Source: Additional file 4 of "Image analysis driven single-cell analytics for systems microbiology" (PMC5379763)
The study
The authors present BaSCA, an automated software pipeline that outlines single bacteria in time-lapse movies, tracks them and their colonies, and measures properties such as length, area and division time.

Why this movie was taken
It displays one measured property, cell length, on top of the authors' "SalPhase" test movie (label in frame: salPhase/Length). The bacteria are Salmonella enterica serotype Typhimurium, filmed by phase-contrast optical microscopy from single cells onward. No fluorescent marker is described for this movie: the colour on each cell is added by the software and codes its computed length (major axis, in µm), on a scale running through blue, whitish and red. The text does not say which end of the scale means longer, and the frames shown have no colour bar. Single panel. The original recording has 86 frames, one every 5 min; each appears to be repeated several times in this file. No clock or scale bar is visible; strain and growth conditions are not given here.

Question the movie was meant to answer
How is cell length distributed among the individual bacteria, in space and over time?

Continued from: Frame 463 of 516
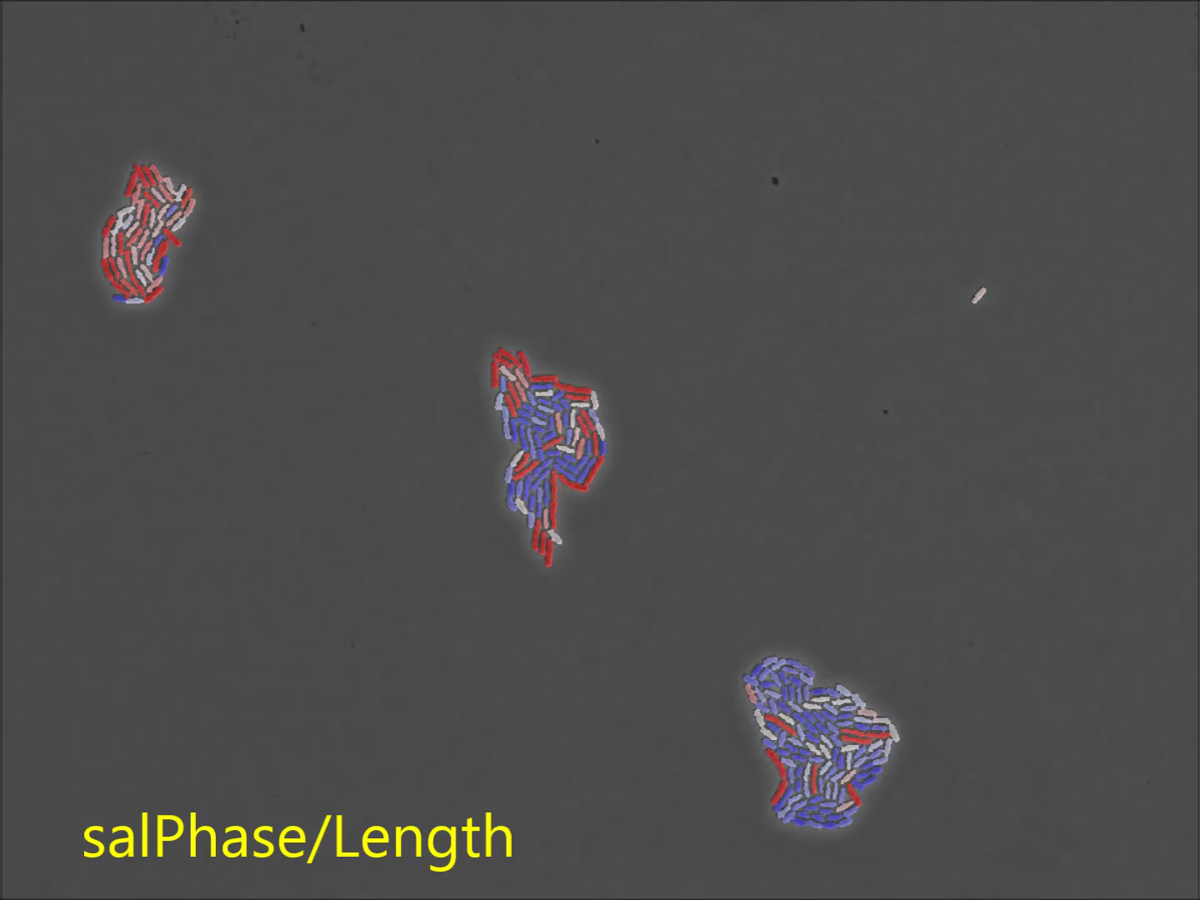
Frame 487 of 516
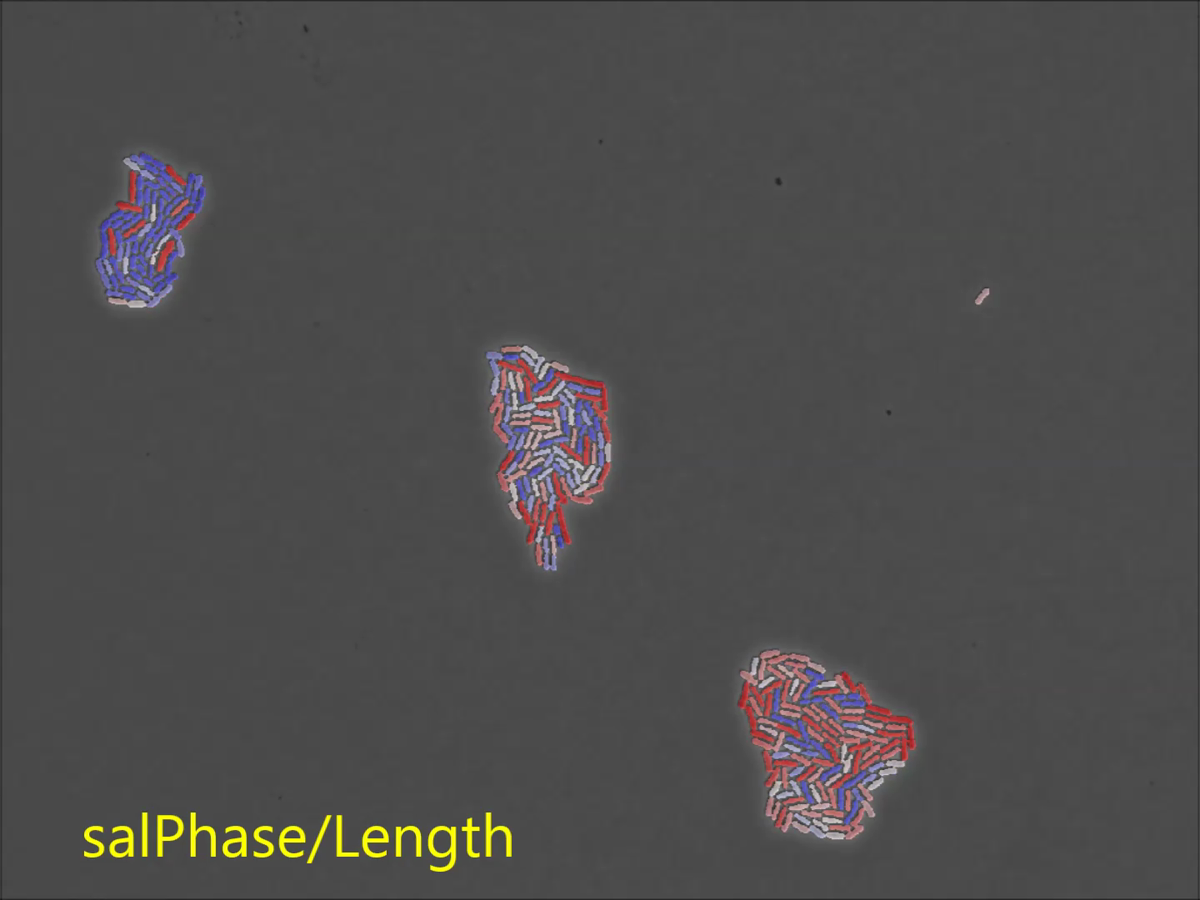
The left and lowest colonies swap phases over these 20 minutes, which fits timing inherited from separate founders better than a division cue shared across the field. All three colonies are again expanding at about 0.8 per hour, close to their rate before the shared slowdown. The left colony's cells elongate until about two-thirds of the colony reads as long, then divide over about 15 minutes, leaving mostly short daughters and a few long stragglers. The lowest colony's newborns instead regrow steadily until most read as intermediate or long. A few late stragglers split meanwhile, and by the end short daughters are spreading through the interior again. The lower tip and upper lobe trail, as expected if late-born cells reach division size later.

The central colony's laggards were delayed rather than arrested: the upper tip divides first, then much of the outer file, and the tail's end last. Its earlier daughters are already elongating, so its lengths are the most mixed. Interior growth probably keeps rounding the bulge and closing its cleft with the tail.

The right-hand cell still shows no clear growth or division.

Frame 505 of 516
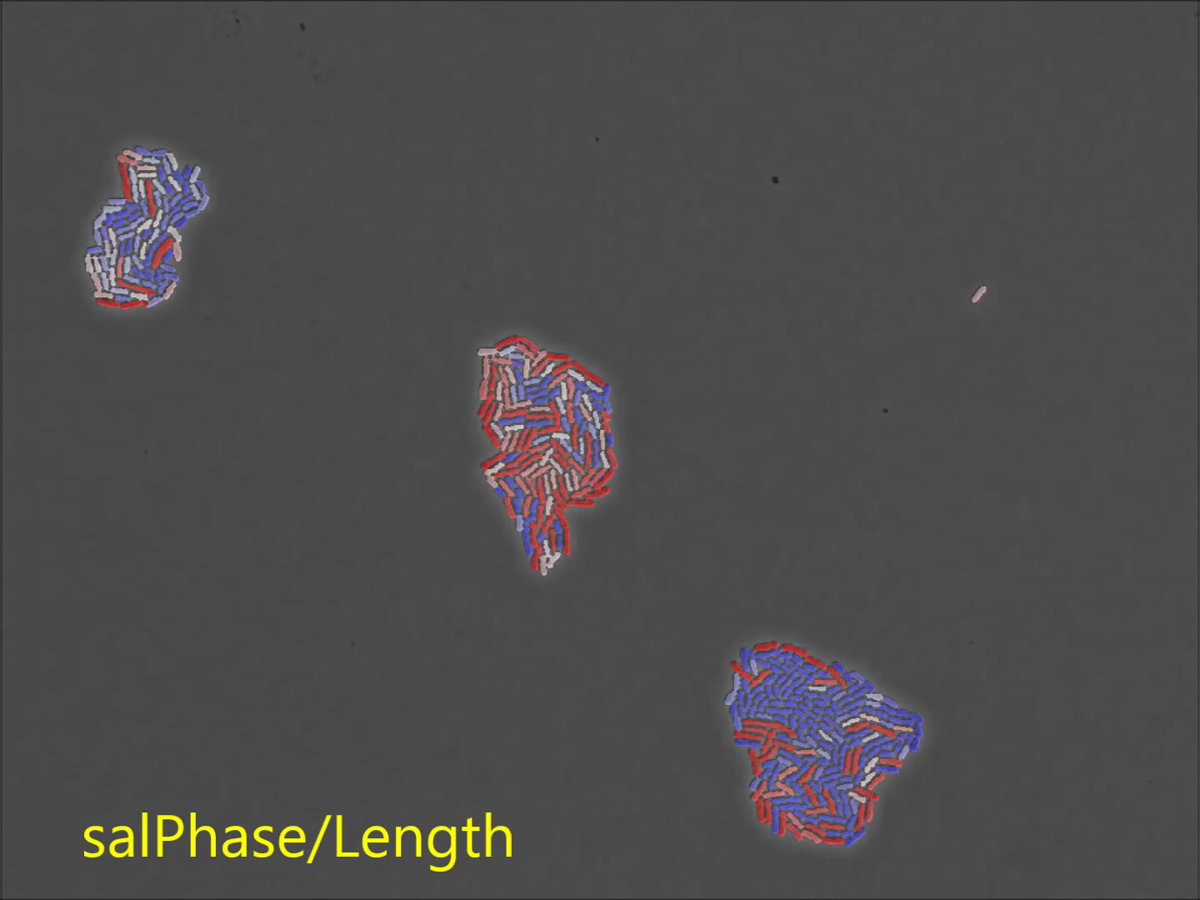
The lowest colony runs another division wave in about 15 minutes, again led by its interior. The short daughters already scattered inside multiply into a broad patch within 5 minutes, and the patch then spreads through the upper half and toward the right corner. Files along the upper rim and many cells in the lower part still read as long, so the regions that trailed last time trail again. Inherited birth timing predicts this, though slower growth or later septation at the rim could also contribute. The interior has clearly not stopped cycling from crowding.

The left colony is mostly regrowing from its last wave. A few stragglers divide, while cells at the lower edge, already longer at the start, reach long readings first.

The central colony's earlier daughters elongate until much of the bulge reads as long. Short cells then appear in its upper interior, on the right flank and beside the tail, so its divisions remain patchy.

The right-hand cell still does not grow.

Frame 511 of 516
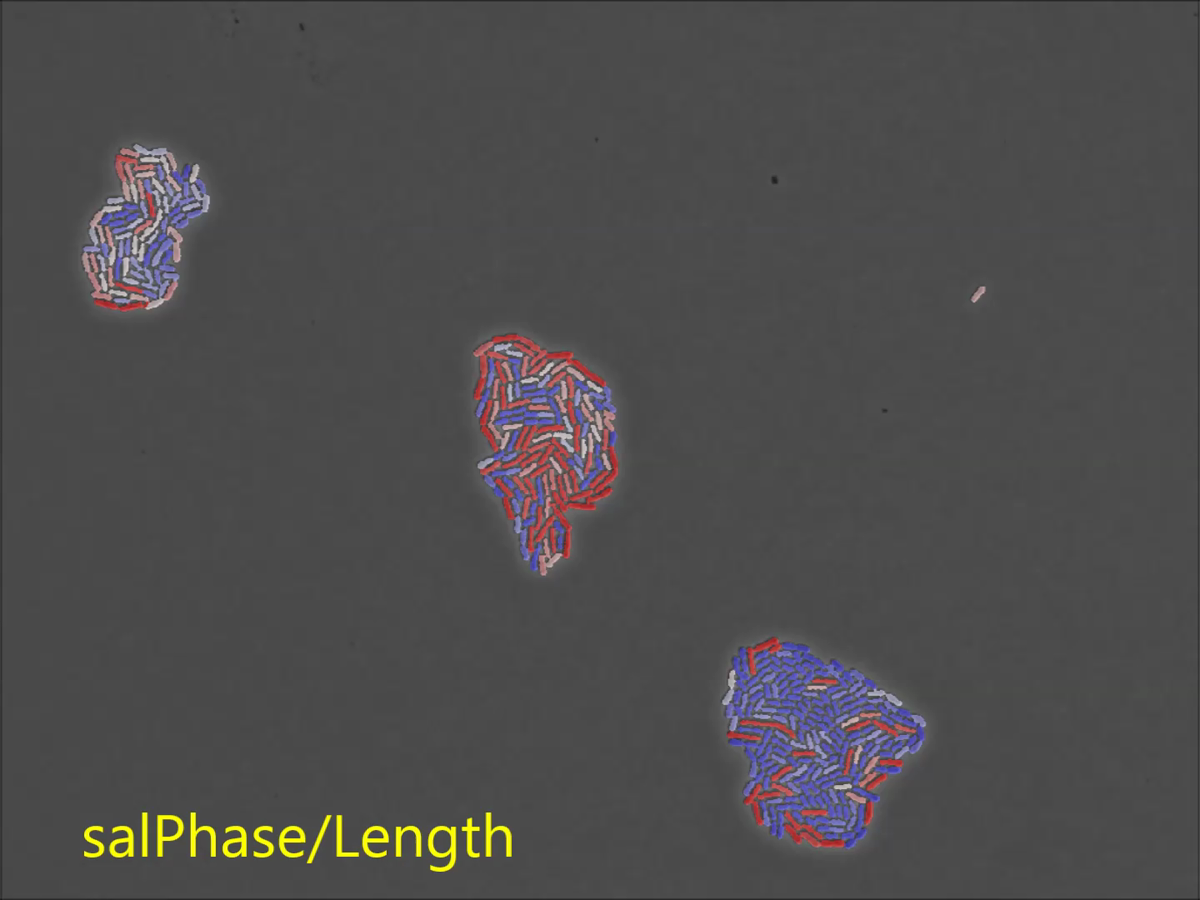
The lowest colony nearly completes its division wave in these five minutes, as septation reaches regions that were trailing. Most long cells along the upper rim and many in the lower half are replaced by short daughters. Rim cells were therefore only briefly late, which fits inherited timing better than a strong growth deficit at the edge, though a small one could remain. The long stragglers left in the upper-left corner, right side and lower tip have probably reached division size with septation unfinished. The first interior daughters barely lengthen, as expected this soon after birth.

The central colony divides and elongates at once: long cells across its middle and beside the tail give way to short daughters, while several near the base of the bulge lengthen further. The left colony mostly regrows, with many daughters now at intermediate lengths and a few late divisions on its right flank. The three lineages thus remain out of phase.

The right-hand cell is unchanged.

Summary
Salmonella cells lengthen by inserting wall along the cylinder, then split at mid-cell, so length rises through each cycle and roughly halves at division. The four founders were separate plain rods at 0 min. Three elongated by 75 min. The lowest divided at about 95–100 min, the left at 115–120 min and the central one at 135–140 min, after growing unusually long. Later cycles took roughly 35–50 min, suggesting that the long first cycle included recovery from lag. By 295 min each lineage was a crowded microcolony; elongation, probably against surface friction, buckled and folded its files. At about 355–365 min all three colonies nearly stopped expanding together while septation continued, then recovered by about 390 min. All were still dividing at 425 min. Their division waves were out of phase, which favours timing inherited from each founder, whereas the shared slowdown points to a field-wide disturbance of growth. Two cells dropped out: the right-hand founder and one granddaughter in the left colony.

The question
The movie answers this partly. Length varies mainly with cell-cycle stage: within a colony the distribution swings between mostly long and mostly short, and it differs between colonies at the same moment. Frame 487 shows a mostly short left colony beside a lowest one of mostly intermediate or long cells; by frame 511 the lowest is mostly short and the left is intermediate. Spatially, similar lengths often form patches, with long cells often left at edges and tips (frames 355 and 511), but the central colony stays mixed. Without a colour bar there are no lengths in micrometres and no histogram. I inferred which end of the scale is long from divisions, and kinship was not displayed.

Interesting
1. Growth nearly stopped in all three colonies at once (about 0.9 to 0.2 per hour) and recovered within about 30 min. Crowding cannot easily explain it, since the smallest colony slowed equally. Temperature, medium or stress are candidates, and an uneven frame interval could mimic part of it. My confidence that expansion slowed per recorded frame is high, but low on cause. Logged temperature and time stamps would decide.

2. Two cells stopped proliferating. The right-hand founder lengthened by about 15% over three hours, then stopped and never divided. A left-colony cell born at about 160 min lengthened until about 250 min and stayed undivided to the end. In a related Salmonella recording, two founders also stayed single and non-growing (PMC8557071). Dormancy, damage or death remain possible; viability dyes and longer filming would separate them.

3. Division waves in the lowest colony led from the right side at first, then twice from the interior, while parts of the rim trailed. Inherited birth timing probably explains this, though slower growth or later septation at the rim could contribute. My confidence is moderate. Lineage trees comparing kinship with position would test it.

4. Cells become smaller: in the lowest colony, area per cell just after a division wave falls by roughly a fifth between 240 and 425 min. Mean birth length also falls over generations in the related recording (PMC8557071), and Salmonella put into rich medium enlarge transiently, then shrink (PMC13018629). The slowdown probably added to this here. My confidence is moderate, since drawn outlines tighten at about 290 min even on the non-growing cell. Added length and growth rate per generation would distinguish these.

